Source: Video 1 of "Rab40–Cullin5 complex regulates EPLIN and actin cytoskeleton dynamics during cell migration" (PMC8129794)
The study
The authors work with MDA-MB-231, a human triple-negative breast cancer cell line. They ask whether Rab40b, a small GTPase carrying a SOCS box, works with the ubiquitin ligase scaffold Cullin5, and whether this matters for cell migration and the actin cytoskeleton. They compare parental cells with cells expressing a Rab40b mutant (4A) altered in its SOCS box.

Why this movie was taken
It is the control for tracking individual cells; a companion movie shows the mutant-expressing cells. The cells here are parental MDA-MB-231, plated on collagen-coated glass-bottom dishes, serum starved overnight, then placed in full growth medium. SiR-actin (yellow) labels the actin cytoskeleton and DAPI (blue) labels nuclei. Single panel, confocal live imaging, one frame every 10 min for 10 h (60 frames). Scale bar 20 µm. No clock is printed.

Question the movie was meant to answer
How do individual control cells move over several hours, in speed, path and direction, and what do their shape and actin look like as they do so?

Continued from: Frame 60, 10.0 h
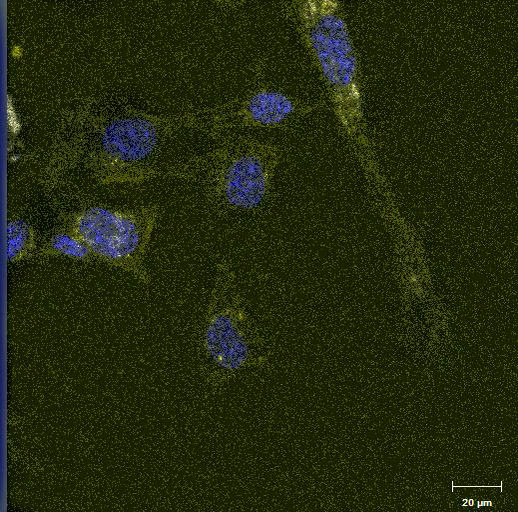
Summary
These MDA-MB-231 cells crawl mostly as individuals. In such cells, actin polymerisation typically pushes the front out, adhesions grip collagen, and myosin contraction brings up the nucleus and rear. Here each step shows only through shape and nuclear movement. At 0–0.3 h the cells already have fronts and travel on separate headings. The compact cell stretches between two lobes with an actin arc (0.8–1.2 h), meets the spindle, then resolves to one front by 2.2–2.5 h. The spindle retracts its tail but soon parks. A dim cell turns back at the left margin by 1.2 h and runs inward. A large cell with a notched nucleus enters at about 1 h beside a nearly still cell and makes the longest run (about 28 µm/h from 1.7 to 3.7 h, 19 to 6.3 h, then 7–8). Two crowded cells slip past each other, share a heading, then separate by 6.9 h. The puncta-rich cell runs and turns at 6.3–6.9 h, and the small top cell turns back from the long process. Most cells slow by 8.3 h and only creep afterwards. Fading serum stimulation, crowding, light stress or the probe could explain this; SiR-actin derives from jasplakinolide, and such probes can alter actin dynamics (PMC12684325).

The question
The movie answers this partly. Nuclear paths are clear: net displacement is roughly 145 µm for the notched cell after it enters, and over 10 h about 70 µm for the puncta-rich cell, 60 µm for the compact cell and 38 µm for the spindle. Short runs approach 40 µm/h (1.2–2.5 h), alternating with pauses. Persistence varies widely. The notched cell's path is nearly straight, the puncta-rich cell turns repeatedly, and the left-margin cell, if it is one cell throughout, covers well over 100 µm yet ends within about 10 µm of its start. Headings are not shared across the field. Shapes switch between spindle, broad sheet and tailed forms. Actin answers least well: edges and arcs show at 0–1.2 h, but label in the two brightest cells falls by about half by 1.7 h. Dimmer cells change much less, so bleaching alone may not explain it; stress fibres and adhesions stay unresolved. Few cells are present, several cross the edges of view, and the mutant comparison needs the companion movie.

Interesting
1. Rear retraction often fails to move the nucleus (spindle, 2.2–2.5 h; notched cell, 10.0 h). Release may discharge tension while the front has stalled. I am fairly confident of the mismatch but unsure of its cause. Imaging paxillin and myosin light chain while inhibiting ROCK would test it.

2. The large notched nucleus faces its notch forward during the longest run (1.7–6.3 h), and the notch deepens and relaxes. It could mark a centrosome pushing on a deformable nucleus, or a lobed, polyploid or binucleate one that rotates. The orientation is moderately certain, the mechanism a guess. Labelling lamin and centrosomes in 3D, and disrupting LINC complexes, would separate these.

3. Cells repolarise, stop or turn after meetings: the left-margin cell at 0.8–1.2 h, the puncta-rich cell at 1.7 h as an incoming protrusion reaches its tail, the compact cell at 1.7–2.2 h, the crowded pair at 2.9–3.7 h, and perhaps the puncta-rich cell at 6.9 h. The small cell rests against the long process from 4.2 h before retreating. In neural crest, contact repolarises protrusions and forces (PMC4552721). Something similar could act here, but coincidence remains possible, contact was often unresolved, and the notched cell slides alongside its neighbour at 8.5–9.7 h. Membrane labels, a Rac sensor and comparison with isolated cells would test this.

